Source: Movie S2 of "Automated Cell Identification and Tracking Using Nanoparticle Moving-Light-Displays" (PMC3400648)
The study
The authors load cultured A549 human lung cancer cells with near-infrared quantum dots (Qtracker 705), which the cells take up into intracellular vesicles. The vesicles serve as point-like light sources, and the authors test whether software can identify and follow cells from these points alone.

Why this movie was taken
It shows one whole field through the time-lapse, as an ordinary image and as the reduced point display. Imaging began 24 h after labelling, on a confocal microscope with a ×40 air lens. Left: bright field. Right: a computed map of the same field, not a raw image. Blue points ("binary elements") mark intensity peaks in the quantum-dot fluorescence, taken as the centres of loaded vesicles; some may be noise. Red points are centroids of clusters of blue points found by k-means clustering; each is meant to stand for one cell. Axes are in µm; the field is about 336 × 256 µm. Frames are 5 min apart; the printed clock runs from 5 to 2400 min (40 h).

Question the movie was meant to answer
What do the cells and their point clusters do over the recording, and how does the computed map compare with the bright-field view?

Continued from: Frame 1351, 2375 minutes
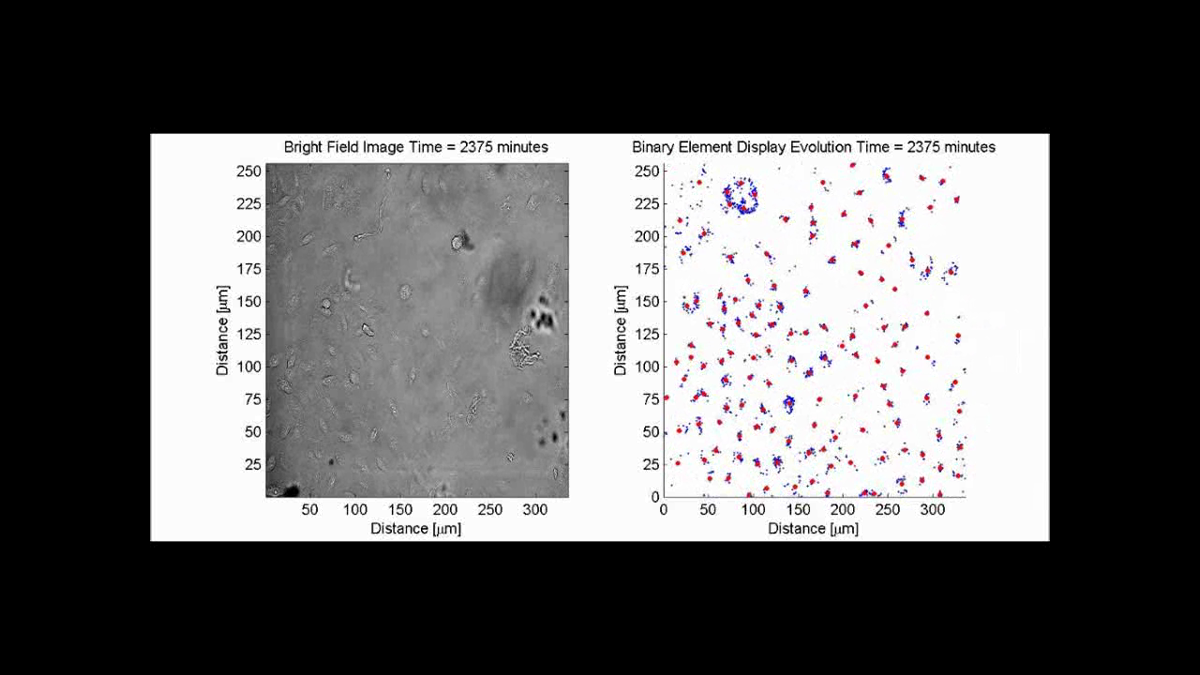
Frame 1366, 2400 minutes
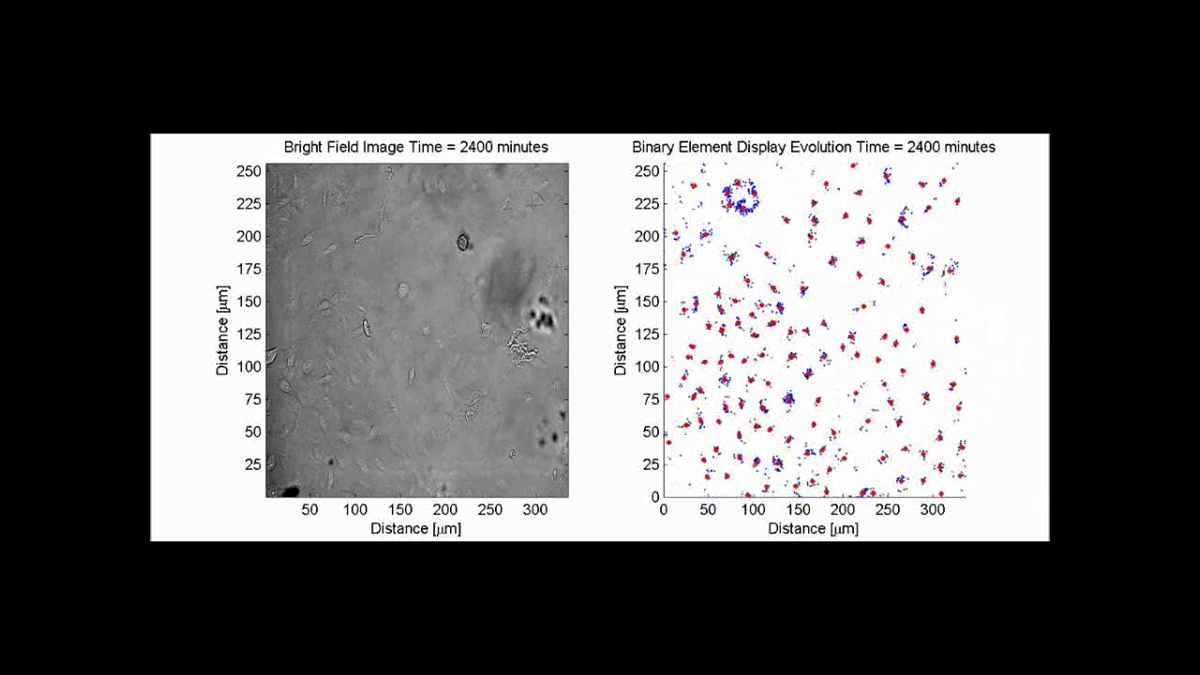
The population ends the recording crowded and still motile, with no clear division in these last 25 minutes. The rounded cell left of centre that I flagged loses contrast without a visible pair of daughters or a clear split of its cluster, so its fate is unknown. The heavily loaded cell in the lower field keeps one compact cluster, which leaves mitosis unproven.

The rounded cell that travelled down from the top now overlaps the dark debris, and from 2385 minutes the two look like one dark-rimmed body. It may be clinging to the debris or lying over it; engulfment cannot be judged. Curved or paired refractile bodies appear for only a frame or two with no matching clusters, so they are probably floating debris.

The large ring, now with five centroids, showed no division in 40 h. It could be one oversized, oversplit cell or cells packed together. Centroids rose from 41 to about 130, a doubling in roughly 24 h, close to the 23.6 h and 27.3 h reported for A549 cultures (PMC7781920, PMC2657126). Edge traffic, oversplitting, noise and missed births make this an imperfect cell count, so the agreement may be partly chance.

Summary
A549 cells crawl and divide while carrying the quantum dots they took up before imaging. Vesicle clusters travel with their cells and are shared out at division, with no new label added. In the clearest divisions, a cell rounds up, its vesicles gather, an adjoining pair appears, and the daughters respread and move apart. Vesicle rings round several cells, consistent with exclusion by the nucleus, collapse before division (285, 680–740, 1350 and 1420 minutes).

Sparse at first, the population divides from about 90 minutes onward, with bursts at 580–655 and 1275–1505 minutes and frequent births, often close together, to about 2365. Between divisions, cells typically crawl at 7–16 µm/h, some trailing vesicles behind them. Edge crossings change the count too. By 2400 minutes the field is crowded and centroids have risen from 41 to about 130. Taken at face value, that is a doubling in about 24 h, close to reported A549 values of 23.6 h (PMC7781920) and 27.3 h (PMC2657126), but edge traffic, oversplitting, noise and missed births make this a poor growth measurement.

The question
The movie answers it partly. Clusters follow crawling cells, and many split when bright field shows a division (270, 890, 1335, 1420 and 2000 minutes). The map also reveals spread cells that bright field hardly shows, and it gives no matching clusters to most debris, though a refractile rod gains points and sometimes a centroid when it stands upright (435, 980–1080).

The match is not one to one. Splitting often lags cleavage, by about 30–70 minutes (1160–1190, 1550–1590, 1840–1880, 1830–1900) and by hours when few vesicles are present (700–1000, 1775–1945). Other sparse pairs are never clearly resolved (2180, 2230, 2325, 2365), so missed births grow commoner as label is diluted. Close cells may swap identities or draw their clusters together (840, 1435). One ring holds several centroids (925, 1505, 2040, 2400), and isolated points gain centroids (1710). Many spread cells are too faint in bright field to check, so the movie gives no overall accuracy.

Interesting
1. The large upper-left ring stays in place without visibly dividing. Followed from 5 minutes, an arc with two centroids and a separate cluster beside it, over a compact oval body, draw together and form one open ring by about 1160 minutes, above a broad grainy patch. It could be one polyploid or senescent cell whose vesicles absorbed a neighbour's cluster on the map, a fused cell, or cells packed together. The persistence is clear; the identity is uncertain. Nuclear and membrane labels, then senescence staining, would test this.

2. Most late clusters are sparse: the typical area of points per cluster roughly halves over the movie. Yet a dense cluster in the lower field left of centre can be linked from 5 to 2400 minutes. It shows no clear drop in points until 1420–1435, when its cell divides and each daughter keeps about half; one daughter cluster then stays dense to the end. Fewer divisions after heavy initial loading could explain it. Unequal inheritance may add elsewhere: in rat pancreatic stem cells, about half of divisions left one daughter unlabelled (PMC3742022). Confidence is moderate for the one division and low for identity in the later crowd. Nuclear tracking with total quantum-dot intensity per cell would test it.

3. The textured clump on the right shifts roughly 30 µm and changes shape, while nearby dark specks stay fixed, excluding stage drift. About half of the shift falls in the first half hour and the rest is slow. Settling or uncurling could explain the fast part, and attached cells may pull on it later. The movement is clear, the cause is a guess. Membrane-labelled cells and a myosin inhibitor would test this against passive settling.

